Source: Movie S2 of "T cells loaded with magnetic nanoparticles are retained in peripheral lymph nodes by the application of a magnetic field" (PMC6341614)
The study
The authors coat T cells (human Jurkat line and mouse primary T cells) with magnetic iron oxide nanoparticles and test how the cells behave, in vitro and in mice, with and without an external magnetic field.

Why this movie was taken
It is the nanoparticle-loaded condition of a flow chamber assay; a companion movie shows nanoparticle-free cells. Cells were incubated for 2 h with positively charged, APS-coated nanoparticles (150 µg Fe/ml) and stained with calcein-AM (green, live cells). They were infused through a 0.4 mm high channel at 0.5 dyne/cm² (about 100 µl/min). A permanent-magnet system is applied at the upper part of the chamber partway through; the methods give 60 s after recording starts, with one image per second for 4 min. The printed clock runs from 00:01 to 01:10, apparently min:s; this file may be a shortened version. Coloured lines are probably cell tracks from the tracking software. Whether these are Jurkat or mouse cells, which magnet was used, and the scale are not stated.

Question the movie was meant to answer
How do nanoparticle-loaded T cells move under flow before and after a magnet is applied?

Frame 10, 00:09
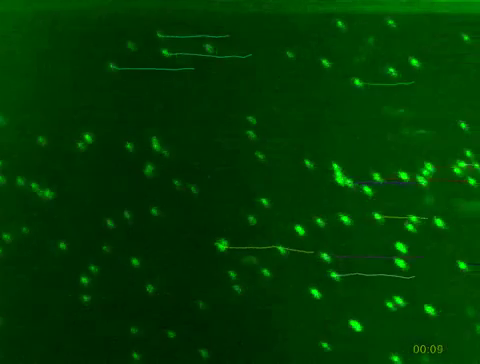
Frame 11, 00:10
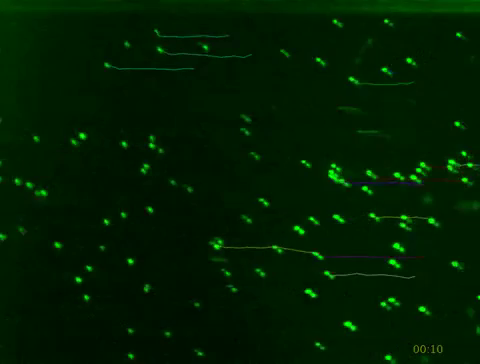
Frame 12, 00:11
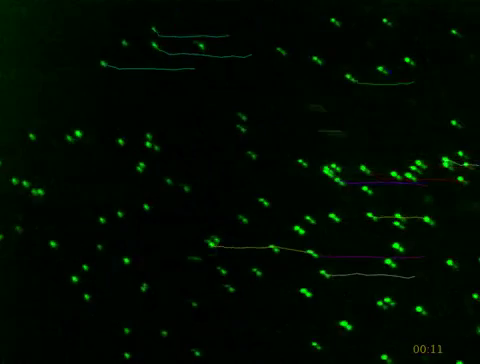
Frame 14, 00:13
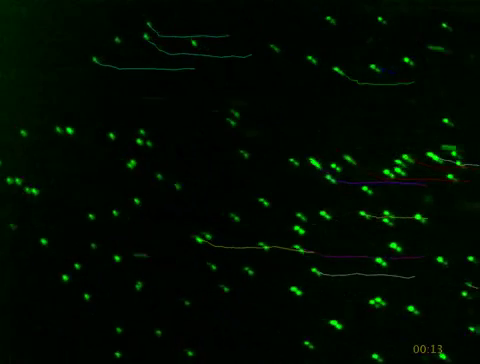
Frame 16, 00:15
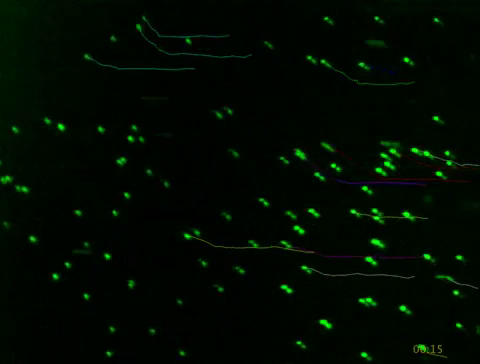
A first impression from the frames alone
About half of the attached cells let go as the pull begins, although drag is falling. Frames: several cells held since the start begin to drift between about 00:09 and 00:15, when drifting cells move at only about a third of their opening pace. Other attached cells stay put to 01:10. Drag alone should release cells at the start, not here. Inference: the pull may peel off iron-rich or weakly bonded cells, or the handling jolt may loosen them. If the pull is responsible, a magnet used to retain cells could also detach adherent ones.

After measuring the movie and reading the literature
Half the stuck cells slip as magnet arrives
In one movie, five of ten iron-coated T cells sitting still on the chamber wall let go within about six seconds of a magnet being fitted, although the cells drifting past had slowed to about a third of their speed; whether the magnet's pull or the jolt of fitting it freed them cannot be told.

The tests that would separate pull from jolt cannot be run on these files, so the cause stays open. What is seen is a release: of ten T cells still on the wall, none leaves in frames 2-8, five leave in frames 9-15, and five remain to the end. Allowing dwells as short as three frames finds no earlier release. Two of the ten, one released and one retained, crept slowly beforehand; without them it is four of eight. The p value of 0.023 is post hoc.

The speed claim holds. Drifting cells fall from 11-13 px/s to about 4-5. The fall begins at frame 6, before the light and jolt of fitting the magnet at frames 8-11. Faster flow had not freed these cells, although drift speed is only a proxy for force at the wall.

Several measurements weigh against a simple 'magnet peels iron-rich cells' story. Four drifting cells become still at frames 12-15, and two later leave, so contacts are made as well as broken. Released cells move sideways no faster than 70 other drifting cells (p = 0.57) and are no brighter than retained ones (p = 0.42); with five cells only a large difference would show. Unloaded cells in Movie S1 also stop and leave. S1's own jolt freed none of three still cells at once, but one left about six seconds later, and 0 of 3 against 5 of 10 is not a significant contrast (p = 0.23).

For the pull, cell A runs only from frames 14-15, and F gathers speed after focus has returned at frame 11, when the sideways drift is steady. Against it, C, D and H start during the light and defocus. I give 50% that the pull contributes, 35% to jolt or surge alone and 15% to chance.

The paper describes and plots retention, in text and Fig. 6; I found nothing on cells already stuck. Its Additional file 1 could not be opened. The nearest opened adhesion study shows a magnet pressing cells on and improving adhesion. Detachment by applied force is established knowledge, so this is at most a new case in one movie of ten cells. A non-magnetic dummy block fitted the same way would decide it.

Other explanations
(1) Handling jolt or a brief flow surge alone, about 35%. For: C, D and H start in the light/defocus frames 9-11. Against: A runs later, at 14-15. A surge shorter than the 1 s interval would not be seen.
(2) Ordinary release by chance, about 15%. For: unloaded S1 cells also leave after arrests, at about frames 20-22, 48-50 and, less clearly, 31 and 69-70. Against: none in frames 2-8, then five in six seconds.
(3) Steady flow drag: unlikely, as drift speed had fallen; but drift speed is only a proxy for wall shear, since height above the wall also changes it.
(4) Image shift, ghost or drawn tracks: rejected; released cells travel tens of pixels while neighbours stay fixed.

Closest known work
PMC6341614 (opened): same movie; reports retention, not release. PMC2828444 (opened), nearest on adhesion: a magnet pressing labelled stem cells onto a membrane for 1 h leaves fewer to fall off; force towards the surface, opposite outcome. PMC6683429 (passages opened): same chamber and coating, reports retention; release not found in the passages read. Not opened, abstracts only: PMC12442055 (magnetically driven nanochains detach biofilm), PMC6857480 (review of cell detachment under force). Searches in checks gave nothing closer. Left as new: only the 5-of-10 release of already stuck loaded T cells as a retention magnet is fitted, cause open.

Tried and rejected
Raw still-spot counts hid the loss: ghosts doubled cells, specks were counted, and new arrests refilled the total. Streak length as a bulk-flow gauge failed, since drawn tracks dominate. Template tracking of B was hijacked by a passing clump. Sideways speed and brightness as iron proxies: no difference. A check stopped before ranking A, and a check matched A to the wrong cell (19.8 px off), so its p = 0.69 is not used; a check takes A's slope from a check. Shift of retained cells as a sign of pull was not used; slight chamber rotation would look the same.

